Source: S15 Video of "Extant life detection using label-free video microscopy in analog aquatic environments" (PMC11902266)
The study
The authors take a digital holographic microscope (405 nm laser) to extreme aquatic and icy field sites and test whether active motion, shape and optical properties can serve as signs of living microbes, without stains or labels.

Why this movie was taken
It is one of the field recordings from the Mt. St. Helens crater, Washington, at the midstream site, where hot spring water mixes with glacier discharge in pools at 30-37ºC. The sample is from the orange mineral deposits there, untreated, recorded at ambient air temperature (about 20ºC). It contains microminerals. The image is a single grey-scale panel reconstructed from holograms; the caption does not say whether it is amplitude or phase. There is no fluorescence: contrast comes from how objects absorb, scatter or delay light. Red arrows are added by the authors to point out an object of interest. Every other frame is kept, running at 7.5 frames per second, 100 frames (about 13 s); the number at bottom right appears to be a frame counter. Scale bar 35 µm.

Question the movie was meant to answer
Can any objects in this sample be told apart from mineral particles, or from passive drift and Brownian motion, by how they move or look?

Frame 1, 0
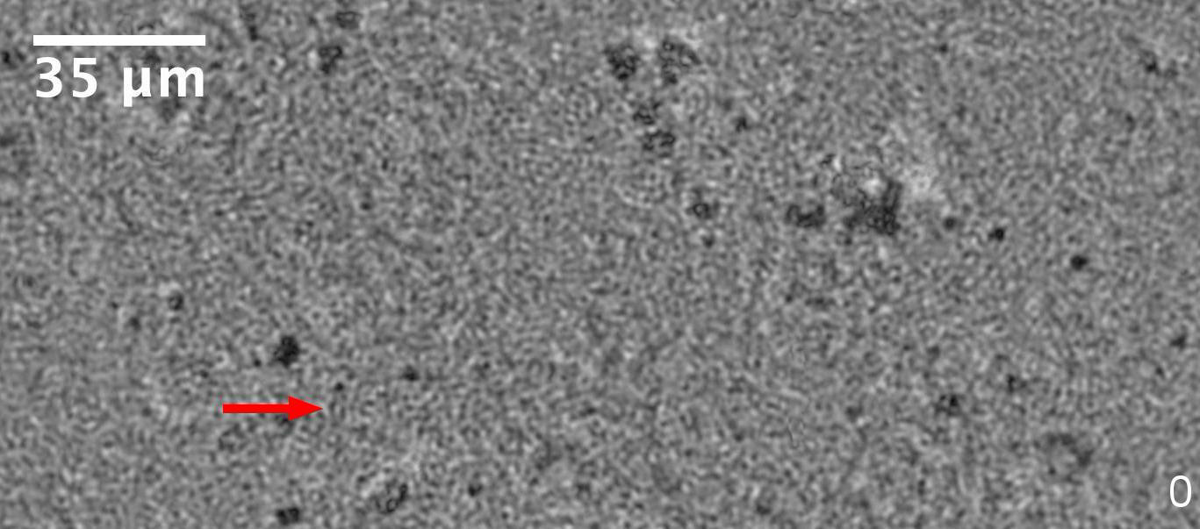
The system is a drop of hot-spring water carrying orange mineral deposit, in which any living microbes are mixed with mineral grains of similar size. The orange material is probably iron oxyhydroxide, a common product of iron oxidation in such springs and often a surface for bacteria to attach to. Neither its chemistry nor the species present is identified here.

A motile bacterium typically turns ion flow across its membrane into flagellar rotation and swims at roughly tens of µm per second. A micrometre-sized grain, by contrast, diffuses only about 1 µm in a second, and bulk flow carries neighbouring particles together. The test is therefore whether one object keeps a course of its own. Cells from 30-37ºC pools may swim more slowly at 20ºC, and attached or resting cells could pass for minerals.

For now the sample shows only a scattered population: compact dark specks about 2-3 µm across, and irregular clusters, from about 5 µm to a loose group spanning roughly 25 µm, that look like mineral aggregates, possibly with cells attached. The authors' arrow ends near a faint speck of about 2 µm, within the bacterial size range but barely above the speckle. Its shape cannot separate cell from grain, and a single frame says nothing about motility.

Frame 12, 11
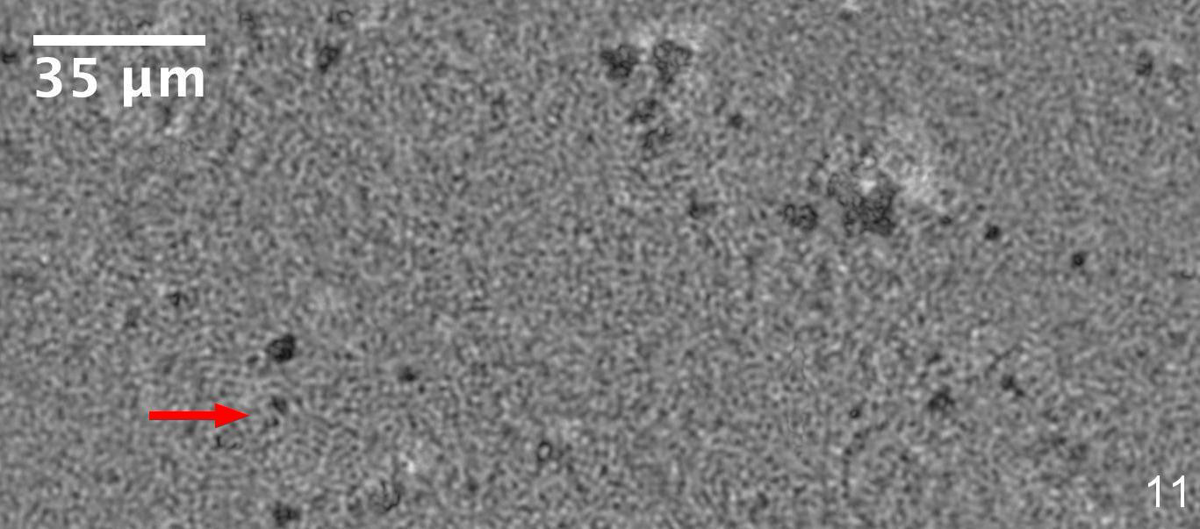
A small swimmer is probably crossing the drop under its own power, at bacterial speed. The authors' arrow follows it about 16 µm toward the lower left, turns sharply back toward the top of the field and rightward for about 8 µm, then heads left again: roughly 31 µm of path. The recording seems to skip frames, because at some steps the grains drift, and the speckle changes, two or more times as much as usual. The true interval is therefore nearer 2.1 s than the nominal 1.5 s, and the speed nearer 15 than 20 µm/s. The grains and aggregates all shift the same way by only about 0.5-1.5 µm, so slow bulk flow carries them. Flow would not turn one object back while its neighbours continue, and diffusion is far too slow.

If the track is right, flagellar propulsion is the likeliest cause. The turn-back could be a reversal of the flagellar motor, as in many bacteria, or a tumble or collision; flagella are not resolved.

The weak point is identity. The swimmer barely rises above the speckle, so the course rests largely on the arrow, which moves in even steps between turns. The darker speck beside its tip now has been nearly stationary there throughout. The aggregates show no self-driven movement, which does not exclude attached cells.

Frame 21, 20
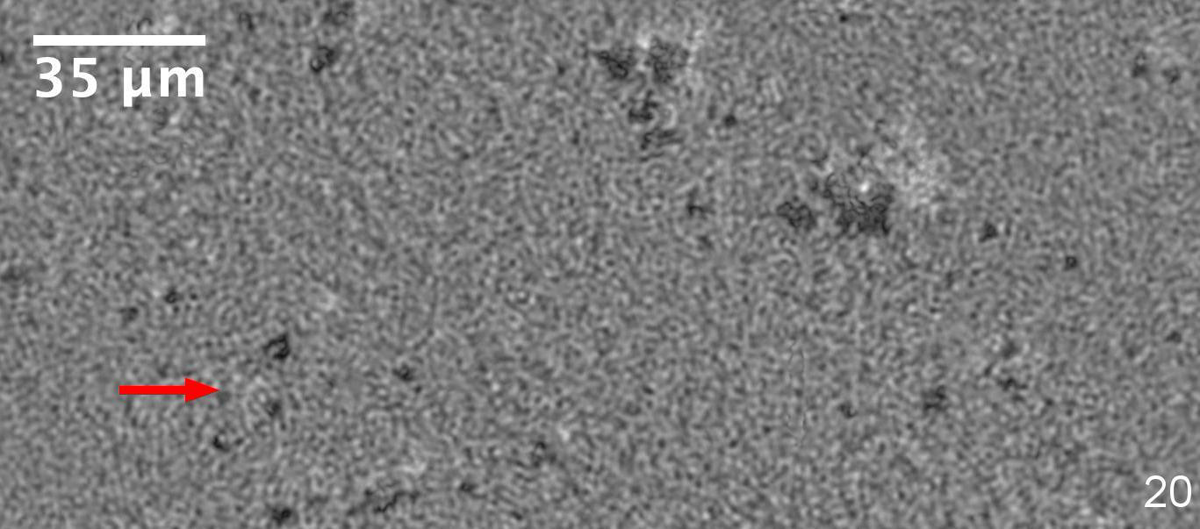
The probable swimmer seems to slow down and then turn. The arrow's course drops to about 4 µm/s leftward for most of the interval, once skipped frames are allowed for, then bends roughly at a right angle, toward the top of the field, and covers about 3 µm in the last two steps. Its net displacement is near 8 µm in about 1.7 s, while the grains move about 1-1.5 µm or less, mostly leftward with the slow flow. Because the leftward leg runs with that flow, the turn across it is the stronger sign of self-propulsion.

A bacterium could slow this way if its motor slackened, or if it swam partly in depth, so that only part of its speed shows here. The turn could be another reorientation by the flagella, but a collision or nearby surface could also cause it.

The darker speck stays behind as the arrow moves on, so it is not the tracked object and behaves like a passive grain. The swimmer itself remains only a faint, intermittent spot just ahead of the arrow's tip, so its speed and turn remain provisional.

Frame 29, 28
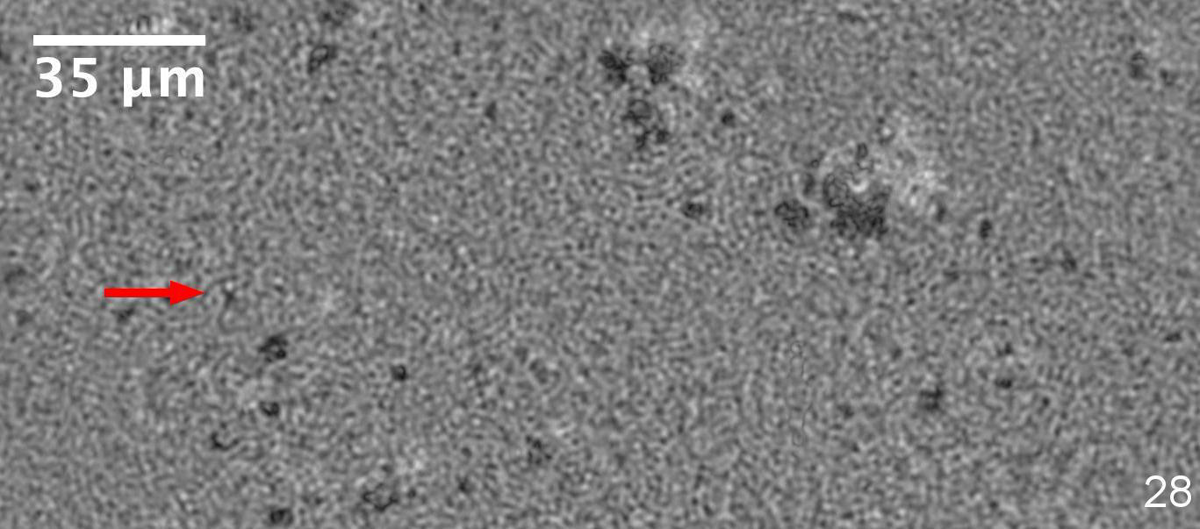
The probable swimmer settles into a sustained run straight across the slow flow, the strongest sign so far that it is alive and propelling itself. It covers about 20 µm toward the top of the field in about 1.5 s, allowing for skipped frames, bending slightly left near the end. It speeds up from roughly 7 µm/s to about 20 µm/s, while neighbouring grains shift only about 1 µm, mostly leftward. Drift would carry the grains along too, and a diffusing particle would not hold a heading this long.

A flagellated bacterium would do this after reorienting, with its flagella pushing steadily again. The apparent acceleration could be a recovering motor or a path tilting back into the image plane.

Identity is firmer too: a compact dark speck of about 2 µm appears beside the arrow tip partway through the run, and a fainter one at its end. It still fades between, perhaps as the cell changes depth or orientation, so exact speeds depend on the authors' tracking. The aggregates show no self-driven movement.

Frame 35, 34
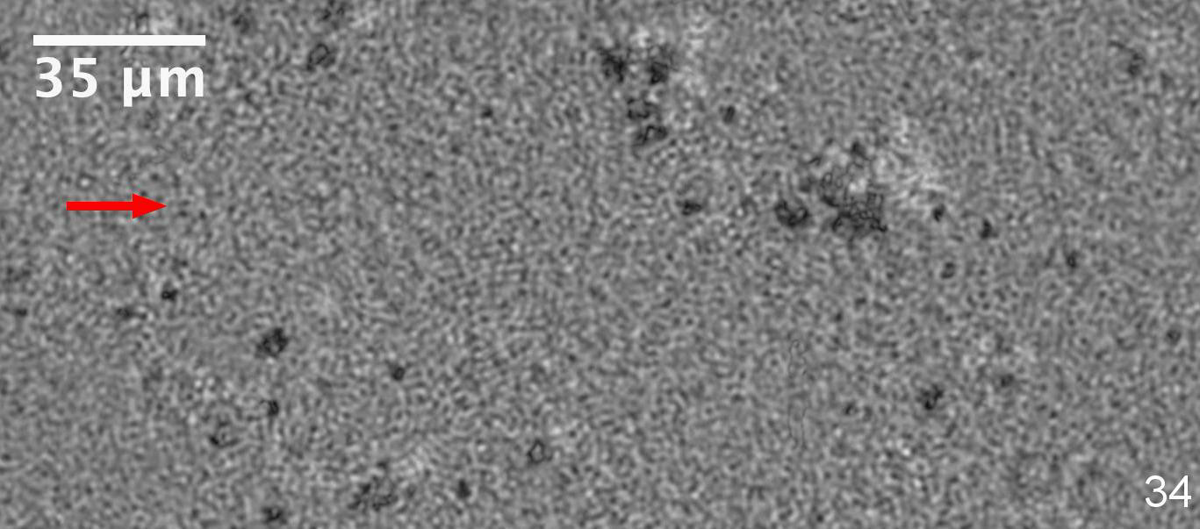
The probable swimmer carries on its run at a steady pace, then seems to slow and turn. It covers about 16 µm toward the top of the field in the first four steps. The body jumps furthest, about 10 µm, at one step where the recording skips several frames; allowing for that, it swims near 20 µm/s, no faster than before. It then bends left at about 7 µm/s. Nearby grains move only about 1 µm or less, including the dark one its path has just passed, so flow explains neither the run nor the turn.

Its shape now helps too. It emerges as a compact dark body, slightly elongated along its path, and just as the run ends it appears for one frame as a short rod about 4 µm long lying across that path. A rod-shaped bacterium pivoting as its flagella reorient would look like this, and pivoting and slowing together fit a tumble or motor change. At this size speckle could distort the outline, so the rod shape is provisional.

The swimmer then fades almost into the background, perhaps tilting or leaving focus, so its final heading rests mainly on the arrow.

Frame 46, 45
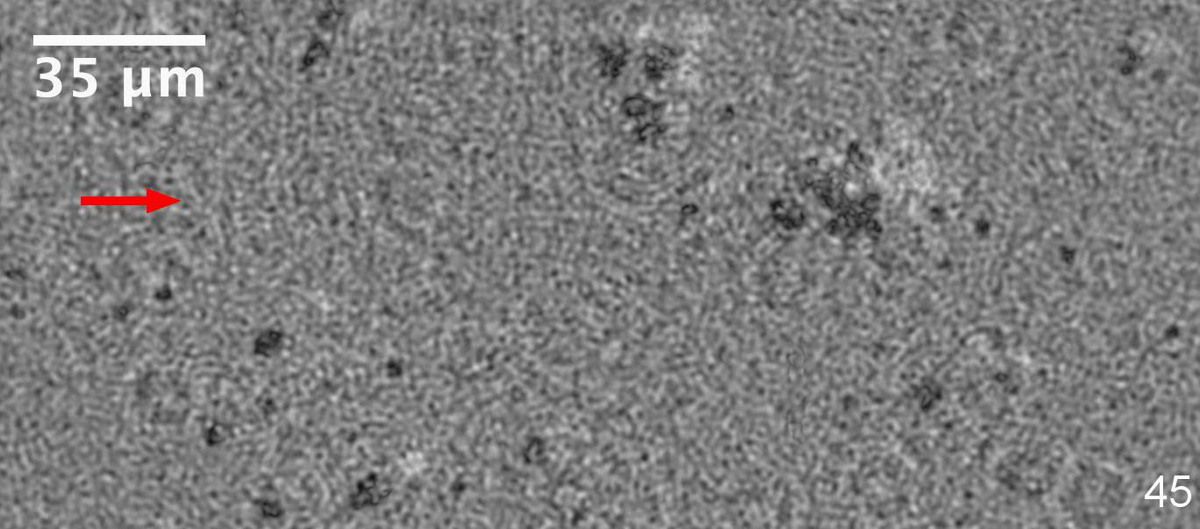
The probable swimmer gives up its fast run and lingers in one small area, reorienting instead of travelling. Its tracked path is about 12 µm in about 2 s, allowing for skipped frames, but it ends only about 3 µm from where it began. It first doubles back about 3 µm, away from the top of the field, then moves about 5-6 µm rightward and slightly upward at roughly 5 µm/s, before creeping about 2 µm upward. The rightward leg is the useful evidence: nearby grains drift about 1 µm leftward over the whole interval, so flow opposes it, and diffusion would rarely carry a cell-sized particle so far in about a second.

Repeated reversals or tumbles with weak forward thrust could cause this, as could swimming partly in depth or contact with a surface. Midway, a short dark streak about 4 µm long lies along the rightward heading beside the arrow tip, which modestly supports a rod-shaped cell. It then sinks into the speckle, so the last creeping steps rest on the arrow alone.

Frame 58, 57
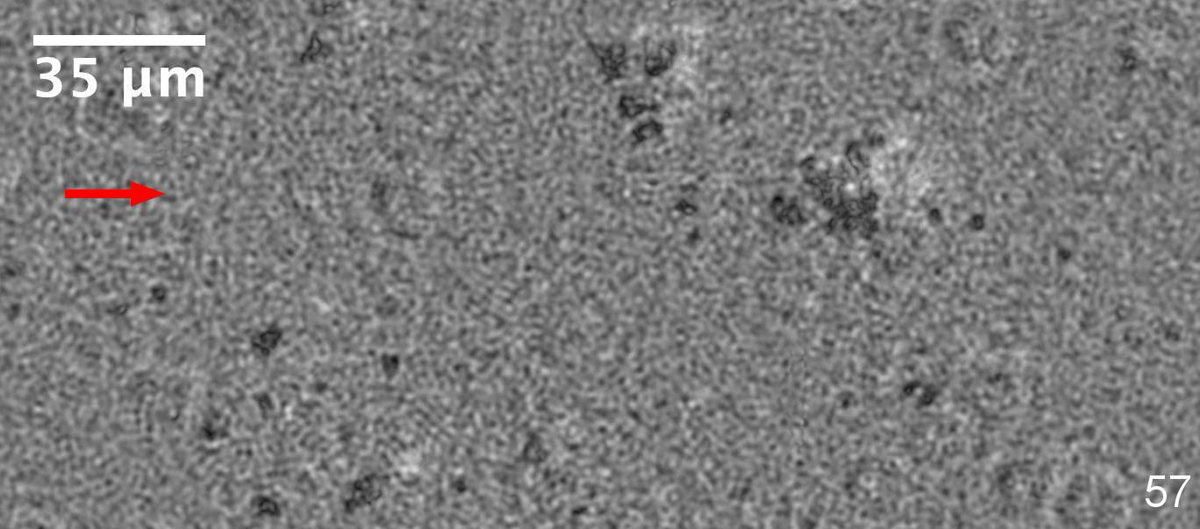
The probable swimmer keeps exploring one small area in darts and turn-backs instead of resuming its long run. It covers roughly 21 µm in about 2.3 s, allowing for skipped frames, but ends only 3-4 µm from its start. It first creeps, then moves about 5.5 µm rightward and toward the top of the field at 8-10 µm/s. It then doubles back for its longest leg here, about 11 µm leftward in roughly two thirds of a second, near 16-20 µm/s. In the last step its track turns again, about 3 µm to the right. Grains drift only about 1 µm, mostly leftward, so flow explains none of these legs, and diffusion would move a cell this size only about 1 µm during the leftward one.

The first turnaround fits flagellar motor reversal or a tumble, though contact with an unseen surface could also cause it. Identity is firmer here because a compact 2-3 µm speck makes that turn itself and the leftward run, just ahead of the arrow tip, then is lost at the end, so the last turn rests on the arrow. Several grains also fade or change outline, so fading and apparent shape are weaker evidence of life than the course.

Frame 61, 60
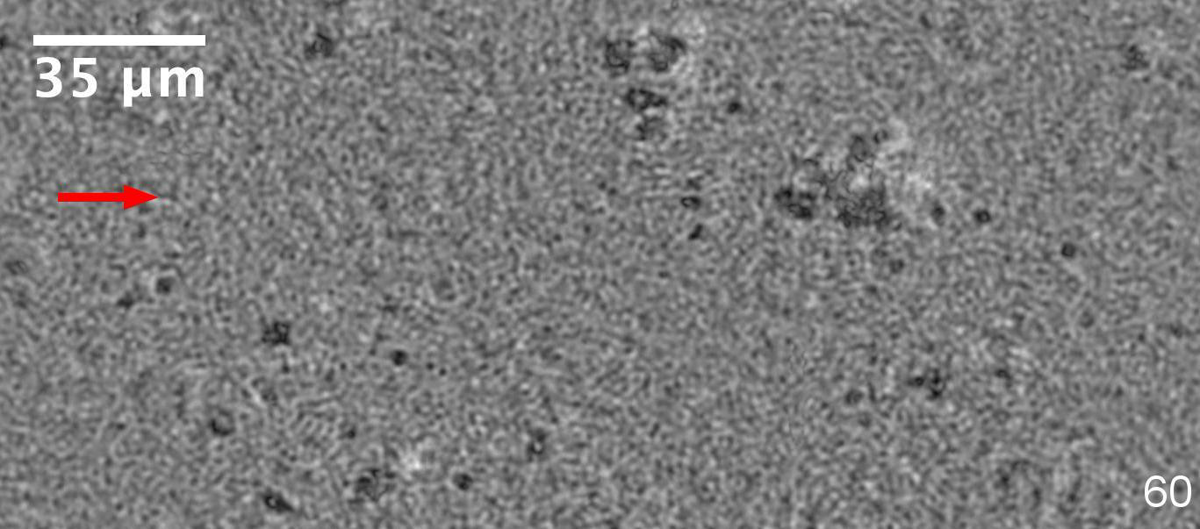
The probable swimmer keeps darting and turning back, but part of its latest turn is shared with the whole sample. It first runs about 7 µm leftward and slightly downward in 0.27 s, roughly 26 µm/s, while the grains barely move, so that leg favours self-propulsion.

In the next 0.13 s its track doubles back about 5-6 µm rightward and up, but the grains and aggregates also jump about 1.5-2 µm the same way and change outline together. They are not swimming: a flow pulse or stage jolt, probably with a small focus shift, moved everything. Subtracting it leaves about 3.5-4 µm of return, still more than diffusion allows and compatible with a flagellar reversal.

This return is weaker evidence than the leftward leg. A dark speck of 1-2 µm lies below the arrow shaft and then near its head, but I cannot link it securely from frame to frame, so the track rests largely on the authors' arrow.

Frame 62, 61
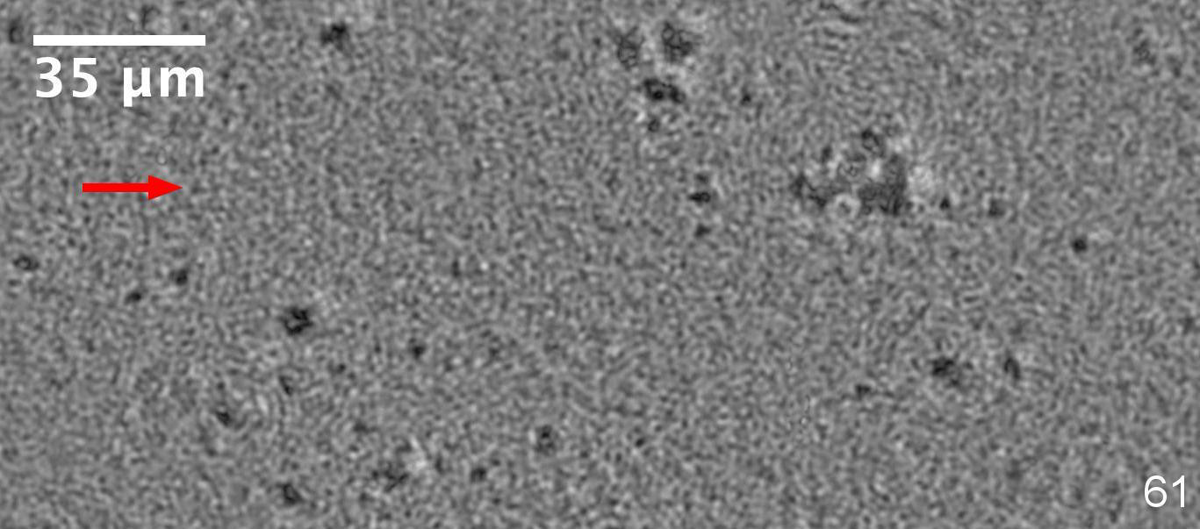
The whole sample is being swept along, so this step says little about the probable swimmer. In 0.13 s most grains and aggregates shift about 2-5 µm rightward and toward the top of the field, roughly twice the previous jump and in the same direction. The arrow moves about 5 µm the same way. Subtracting the typical grain shift leaves only 1-2 µm, no more than the spread among the grains, and the arrow's nearest neighbours move about 3-5 µm. Passive carriage alone could explain this step.

The grains do not all move equally, which favours a flow pulse that differs with depth over a simple stage jolt, though their changing outlines, probably from a focus shift, blur the comparison. No distinct cell stands out at the arrow tip. The return described in the last note now looks less like a flagellar reversal, because the pulse was already building then. The earlier runs, made while the grains barely moved, remain the evidence for life.

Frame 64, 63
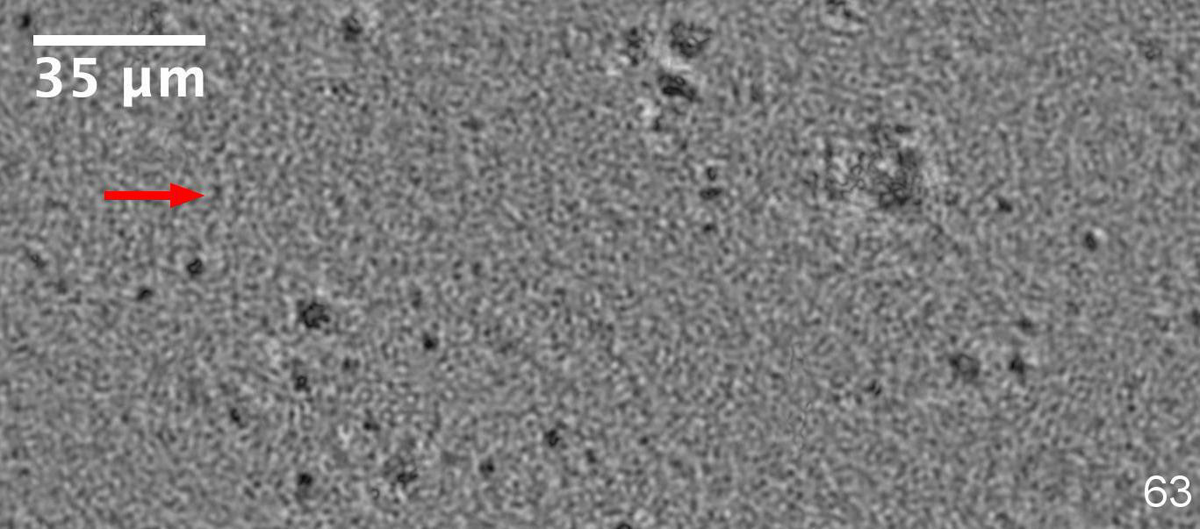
The probable swimmer again moves out of step with the carried grains, so self-propulsion regains some support after the ambiguous sweep. In the first step its track advances about 4 µm rightward while the grains move only about 0.8-1.4 µm, leaving roughly 3 µm of its own. In the next step the grains slide about 1.1-2 µm further, rightward and toward the top of the field, but the arrow drops about 2 µm, mostly downward. The grains' larger slide probably reflects a skipped frame rather than faster flow, since the surrounding speckle also shifts twice as far. Carriage by the same fading flow would not make the swimmer lead and then lag.

A bacterium darting and then braking or turning against the flow could do this, though flow that differs with depth could mimic part of it. A faint dark speck just ahead of the arrow tip also makes the advance, then nearly stops. That supports the lag better than the downward turn, which rests mainly on the arrow. The large aggregate breaks into a diffuse outline, more likely through defocus than dispersal.

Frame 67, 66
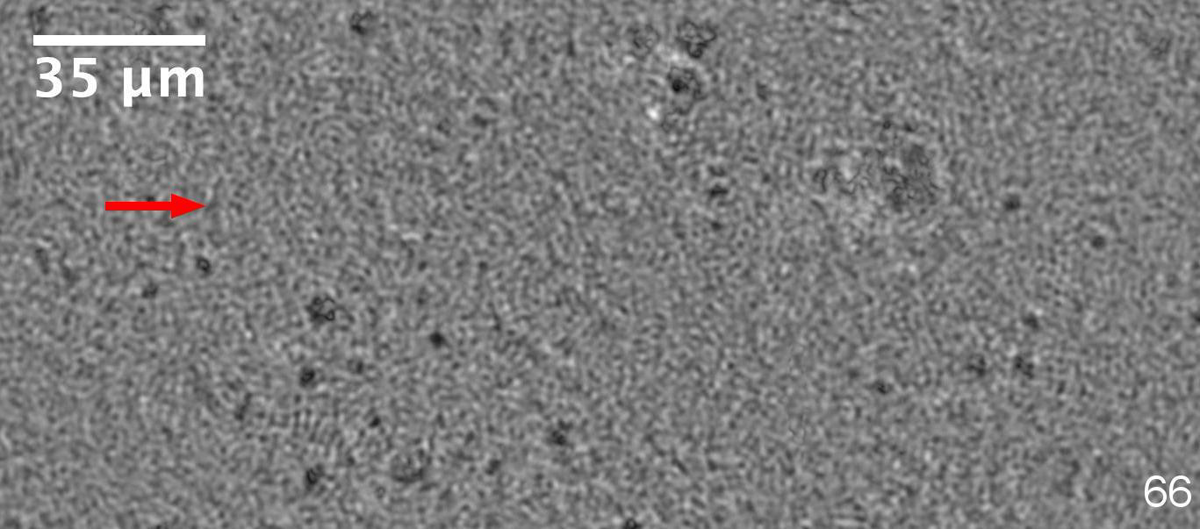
The pulse that swept the sample is dying away, and the probable swimmer seems to make one short move against its direction before nearly stopping. In the first step its track drops about 1.6 µm away from the top of the field, while the grains slide about 0.5 µm rightward. The grains then move another 0.7 µm rightward and slightly up as the tracked point holds still, and in the last step both barely move. Relative to the grains, it ends about 3 µm downward and to the left.

A bacterium pushing weakly against the flow after turning could lag like this. Slower flow at its depth could explain the hold, but less easily the downward step. No body can be followed at the arrow tip, so this adds only modest support for motility.

The grains and aggregates fade and change outline together, probably through a focus shift, so their shape says nothing about life here.

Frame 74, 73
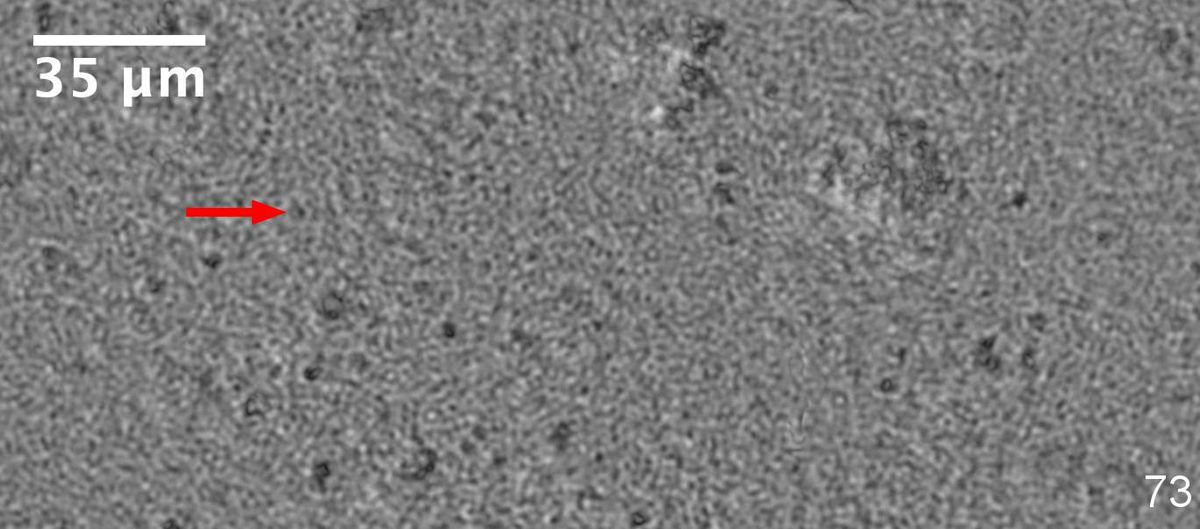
The probable swimmer ends its pause and makes a new run, again separating itself from the grains. It holds almost still for about half a second, then travels about 17 µm in roughly 1.1 s, mostly rightward. Its track leaps ahead in the last two steps, but the recording skips about three frames there; allowing for them it swims at a fairly steady 15-20 µm/s. The grains creep only about 1-2.5 µm rightward and slightly up over the whole interval, so the weak remaining flow cannot carry it this far. Its course also arcs, first slightly toward the top of the field and then downward, against the grains' upward drift.

A bacterium whose flagella resume pushing after a reorientation would do this, reaching full pace within a step or two. The arc could reflect a nearby surface.

A faint dark speck sits just ahead of the arrow tip during the pause, early in the run and again at its end. It is lost between, so that part rests on the authors' tracking.

